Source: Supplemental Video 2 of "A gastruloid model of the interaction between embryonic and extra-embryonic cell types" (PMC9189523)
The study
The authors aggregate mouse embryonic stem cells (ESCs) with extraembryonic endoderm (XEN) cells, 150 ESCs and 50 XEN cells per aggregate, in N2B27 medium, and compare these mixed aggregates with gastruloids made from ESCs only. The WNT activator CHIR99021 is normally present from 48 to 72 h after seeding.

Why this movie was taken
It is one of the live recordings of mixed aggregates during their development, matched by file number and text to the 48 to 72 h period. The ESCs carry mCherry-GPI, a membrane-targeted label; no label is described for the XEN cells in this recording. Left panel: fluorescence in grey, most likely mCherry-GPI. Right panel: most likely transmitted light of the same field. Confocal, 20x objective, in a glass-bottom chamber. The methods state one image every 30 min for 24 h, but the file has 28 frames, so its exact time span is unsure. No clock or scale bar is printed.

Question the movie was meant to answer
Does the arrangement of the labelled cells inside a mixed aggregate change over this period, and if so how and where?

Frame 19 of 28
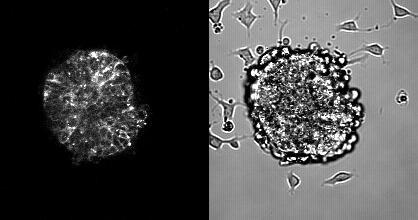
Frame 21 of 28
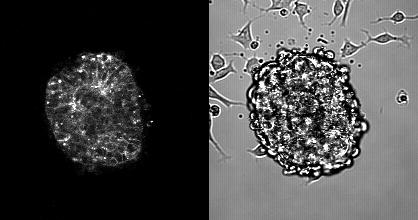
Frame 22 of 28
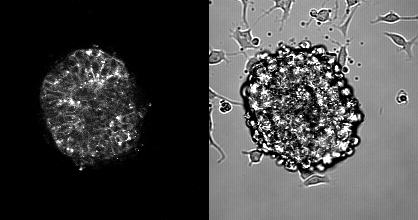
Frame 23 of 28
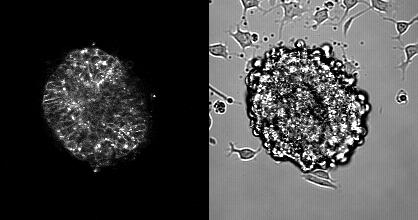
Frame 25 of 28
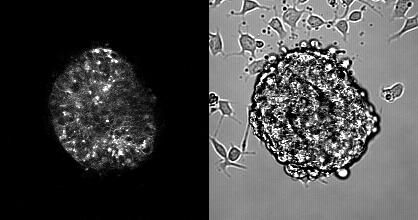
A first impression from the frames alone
Two separate inert bodies start moving once spread cells reach them. Seen: the body beside the lower flank lies still through about frame 18, then shifts back and forth from about frame 19-20 as spread cells reach it. This is in addition to the body on the opposite side, still until about frame 23 and then displaced with a cell attached. Established: extraembryonic endoderm is endocytically active and some endoderm cells can clear debris. Inference: two events make capture or attempted engulfment by probable XEN cells more likely than one chance contact, so XEN cells might help clear dead cells around or inside mixed aggregates. Internalisation is not shown.

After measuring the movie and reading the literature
Crawling cells drag dead-looking debris along
Two of two still pieces of debris beside a mixed stem-cell aggregate began to move when crawling cells touched them, but in neither case was the debris shown to be swallowed, and neither the cells nor the debris were identified.

What is not tested comes first. These files cannot show whether the crawling cells recognise dead cells, whether they take them up, or whether they are XEN cells. The red panel is clipped to zero, XEN cells carry no described label, and transmitted light cannot tell inside from on top.

What is seen is firm but small. Two dark bodies lie still beside the aggregate for most of the film, and 2 of 2 start to move in the first frame in which a spread cell's process is on them. The left body moved at most 0.45 px per frame over frames 3-18, then 5-13 px per frame. The right one drifted 2.6 px in total over 23 frames, then moved up to 14 px per frame. A fixed mark on the glass stays in place, so the stage did not carry them.

The two bodies then behave differently. The right one is towed by a single cell over frames 25-28, which implies adhesion; its core does not shrink. The left one becomes granular and moves back and forth, in three frames with no cell body over it. That counts against stable capture.

Video 1, an earlier mixed aggregate, gives one contact followed in full. A process meets a chain of debris, compacts it and brings it to the cell; for about three frames it lies over or in the cell, then it is outside again. That chain was already drifting before contact, so contact is not always what starts movement. Lasting internalisation is shown in 0 of 3 bodies. In ESC-only video 6, which lacks spread cells, six of six resting bodies stay put. This fits the need for a mover and says nothing about recognition.

Carrier identity is inference. Spread cells appear in 2 of 4 mixed-aggregate movies and 0 of 2 ESC-only movies, but the movies without them are later recordings with another cell line, so the comparison is confounded. Nor do two contacts favour engulfment, as the first reader argued: in a field filling with motile cells, contact is expected.

The passages found in the paper do not discuss debris handling. The kind of event is known: fibroblasts touch, pull and sometimes fail to engulf dead cells, and embryonic epithelium pushes and clears apoptotic cells. What remains is a probable new setting, not a new process. A XEN membrane label, an acid-sensitive corpse dye and inert beads would decide it.

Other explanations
Shares are exclusive and add to 100% with the best explanation.
1. Completed phagocytosis, about 12%. For: the right body lies within the cell outline in projection in frames 26-28; some video 1 cells hold refractile inclusions in frames 41-49. Against: transmitted light cannot separate inside from on top; in the one sequence followed the debris is outside at the end.
2. Pure pushing by passing cells, no adhesion, about 10%. For: many motile cells, and the left body goes back and forth. Against: towing of the right body, and retraction of the chain in video 1.
3. The bodies are living cells that move themselves, about 6%. For: left body granular and moving with no cell over it. Against: 18 and 23 still frames, and onset at contact in 2 of 2.
4. Stage, focus or file artefact, about 2%: fixed mark stays, onsets differ.
Separate question, carriers are ESC-derived: about 25%, not excluded because the red panel is clipped.

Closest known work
Nearest: PMC6796833 (opened). Live L929 cells touch a necroptotic cell with a pseudopod, pull it in and form a cup; uptake is not always successful and two cells can rip a corpse apart. Same: touch, pull, incomplete handling. Differs: fibroblast line, labelled membranes, lysosomal delivery shown.
PMC13522565 (opened): zebrafish surface epithelium and mouse trophectoderm clear apoptotic cells; 'epithelial arms' push targets, separately from phagocytic cups. Same: early embryonic cells move corpses. Differs: intact epithelium, not extraembryonic endoderm on glass.
PMC2919048 (opened): extraembryonic endoderm lines compared; the search words returned nothing on debris handling.
PMC7446839, PMC5712531 (abstracts only): other non-professional phagocytes.
Left as new: only the setting, probable XEN-derived cells around a mixed aggregate. No paper on XEN cells handling dead cells was found in nine title and abstract searches, which cannot establish absence.

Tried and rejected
Red label in bodies or carriers: panel clipped to zero, no power. Core area as a sign of digestion: no loss. Automatic track of the right body after frame 25 jumped to the aggregate; replaced by seeded centroids. One of two bodies tracked in video 3 failed (minimum correlation 0.42) and is not used; the other stayed within 2 px net. A third, three-lobed piece at about (363,117) in the main movie lay still early and was then overlapped by the aggregate edge; matching became unreliable (correlation about 0.3 from frame 9), so it is not counted. Debris load with versus without XEN cells: not compared, because debris piles up around both kinds and age and optics differ.

